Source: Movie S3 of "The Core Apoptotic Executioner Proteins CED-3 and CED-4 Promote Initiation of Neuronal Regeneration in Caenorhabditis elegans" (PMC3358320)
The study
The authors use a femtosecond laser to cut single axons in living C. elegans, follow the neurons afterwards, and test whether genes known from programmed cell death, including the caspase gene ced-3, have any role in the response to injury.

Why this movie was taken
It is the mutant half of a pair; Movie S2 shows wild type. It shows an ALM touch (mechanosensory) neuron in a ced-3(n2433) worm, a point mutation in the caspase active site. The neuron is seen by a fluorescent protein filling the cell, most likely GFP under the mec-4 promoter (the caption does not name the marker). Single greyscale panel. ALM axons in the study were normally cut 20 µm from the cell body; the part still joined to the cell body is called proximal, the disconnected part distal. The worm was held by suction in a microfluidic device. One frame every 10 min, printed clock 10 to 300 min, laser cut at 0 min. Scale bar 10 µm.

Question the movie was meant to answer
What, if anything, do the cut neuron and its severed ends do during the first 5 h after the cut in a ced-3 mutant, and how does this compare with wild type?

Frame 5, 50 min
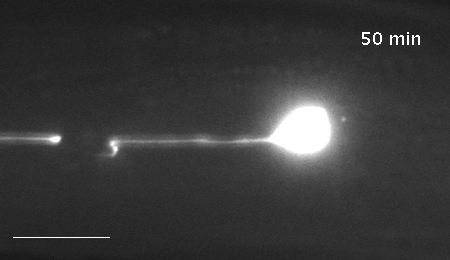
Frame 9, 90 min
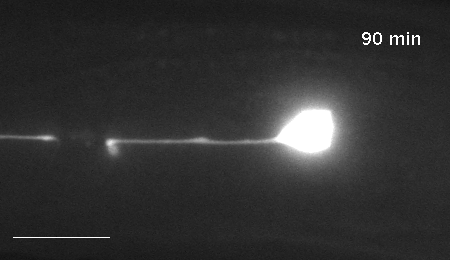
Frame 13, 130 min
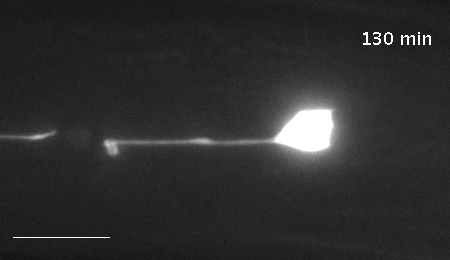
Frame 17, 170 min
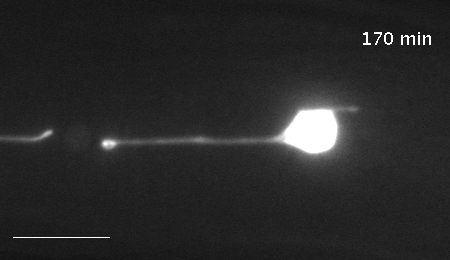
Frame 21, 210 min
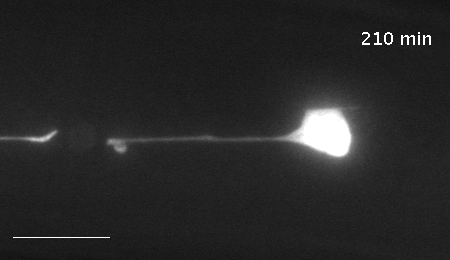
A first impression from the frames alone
A faint round body inflates in the cut site, far larger than the lost axon piece could supply. The frames show a faint disc from about 60 min (only hinted at 50 min). It grows from under 2 to about 3 µm, fills most of the gap, and stays midway between the ends while the neuron drifts rearward by several µm, so it is fixed in the tissue and is not an optical ghost. Its signal changes little while the axon dims. If the touch axon is a few tenths of a µm thick, a 3 µm piece of it has roughly a tenth of the membrane area of a 3 µm sphere, so the body cannot simply be the severed piece rounded up. Inference: an epidermal vacuole or phagosome filling with fluid, a damaged neighbouring compartment, or an autofluorescent laser scar. Slow growth over hours suggests an active host-tissue response, which could block reconnection and confound the genotype comparison.

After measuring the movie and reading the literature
A faint round body widens at one cut
In one mutant worm, a faint round body between the two ends of a laser-cut touch axon widened from about 2 to 3 micrometres over roughly three hours and then nearly stopped; what it is and why it widens are untested.

What cannot be tested comes first. This is one cut in one ced-3 worm, in widefield, with no depth stack, second colour, tissue marker, pre-cut image or mock cut. Identity and cause are therefore open.

What is seen is solid. From 50 to 290 min a disc stands 7-10 grey levels above its surroundings in all 13 frames tested, against an off-site scatter of about 0.4-1.0. Its fitted diameter rises from about 1.8 µm at 50-90 min to 3.0-3.1 µm after 200 min, where it nearly levels off. A fit-free width agrees. It moves 7 µm with the drifting tissue and mostly keeps its distance from a swelling on the axon. Its start is uncertain, since before 50 min the gap is narrow and lit by the tips.

One measurement went against my first reading. I had said that its total light doubles; in a fixed aperture the gain is about 1.4-fold and near the noise, and the core dims from 11-13 to about 8-10. A small spot going out of focus would also widen and dim. It should dim about twofold for this widening, more with bleaching, and it dims less; disc size also does not follow axon sharpness. I therefore disfavour defocus but cannot exclude it.

My best reading, at about 0.5, is a swollen compartment in laser-damaged tissue, perhaps epidermis. The pulses vaporise tissue, and round autofluorescence at the cut is a published sign of collateral damage in PMC3590135. That leaves only the slow widening as new. Phagosomes around ALM debris are known, but no cargo is visible here. The reader's membrane argument holds only for a sphere and an assumed thin axon. Passive swelling fits the curve, so an active host response is not shown.

The body appears in 1 of 2 testable cuts: the mutant and not the wild type of Movie S2, where only brief mottling reaches 5.4 and late scores reach 4.2. Movie S1 is not testable. One animal per genotype says nothing about ced-3. The distal tip lies beside the rim at the end, but it had bent earlier and often sat apart, so obstruction is only a suggestion.

Figure 2e prints the disc faintly at 140 min without comment; the text passages and Methods read do not mention it, nor do Figures 1, 3, 6, S1, S3 and S5. The deciding experiment is repeated real and mock cuts with z-stacks, epidermal and phagosome markers, and an autofluorescence channel.

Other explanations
1. Defocused or slowly sinking small spot (0.18, raised by). For: flat disc, widefield image, modest light gain, falling core. Against: conserved light predicts core falling about 2-fold (more with bleaching) for the 2.06 to about 3 µm widening, observed roughly 0.8-fold (inference); disc size is unrelated to axon width, a focus proxy (rho 0.11, p=0.61), but this does not track the body's own depth. 
2. Autofluorescent laser scar (0.12). For: site, slow fading. Against: a fixed scar should not widen. 
3. Neuronal bleb or severed axon piece (0.1). For: the neuron is the labelled cell. Against: much dimmer than the axon, no visible link; a 0.3 x 3 µm cylinder has about 2.8 µm2 of membrane, a 3.1 µm sphere about 30 (axon diameter assumed). Later membrane supply not excluded; a flat disc needs less. 
4. Pre-existing body, for example a nucleus, coming into focus (0.06): no pre-cut frame. 
5. Gas bubble (0.02): should appear early and shrink and would not be bright. 
6. Camera, ghost or display artefact (0.02): follows the tissue through 7 µm of drift. 
Phagosome (0.15, counted inside the best class): muscle CED-1 phagosomes encircle ALM debris at 4 h, but no bright cargo is seen here and exopher phagosomes in hypodermis break up within about 2 h, which this does not.

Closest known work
Nearest: PMC3590135 (passages opened). Same: round autofluorescence at a femtosecond cut in C. elegans, plus long-lasting cuticle bubbles in 4 animals. Differs: D-type motoneurons, MHz laser, seen after surgery; no widening over hours in the passages read. What is left as new is only the slow widening, to a plateau, in one ALM cut. 
PMC6242819 (passages opened): same neuron and lesion; muscle phagosomes clear labelled debris within 12 h; no dim widening body in the passages read. 
PMC10023159 (passages opened): touch-neuron exophers taken up by hypodermis; bright, from the soma, fragmenting. 
PMC7066168 and PMC4254741, passages opened: cutting methods, no such body found. 
PMC7855202, PMC13762749: titles and openings only, epidermal wound repair. 
Nine searches found no report of a slowly widening body between severed ends.

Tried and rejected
Display or ghost artefact: rejected by off-site nulls and tissue drift. Defocus: not rejected, only disfavoured. My earlier statement that total light about doubles is withdrawn: it depended on fitted diameter, and a fixed aperture gives about 1.4-fold with large noise. Filled ball versus disc or shell: weakly separated, so a spherical volume (3 to 15 µm3) is not established. First landmark script failed from frame 5 on and was replaced. Soma-to-disc distance drifts 17.8 to 22.6 to 19.8 µm because the saturated soma outline changes; a landmark that does not confirm fixity. Tip deflection: the tip bends already at 100-120 min, touching the rim closely (0.16-0.45 µm) only at 110-120 and 270-300 min and lying mostly 0.5-1.5 µm away between, so no cause is shown. Genotype effect: one animal each, untestable.

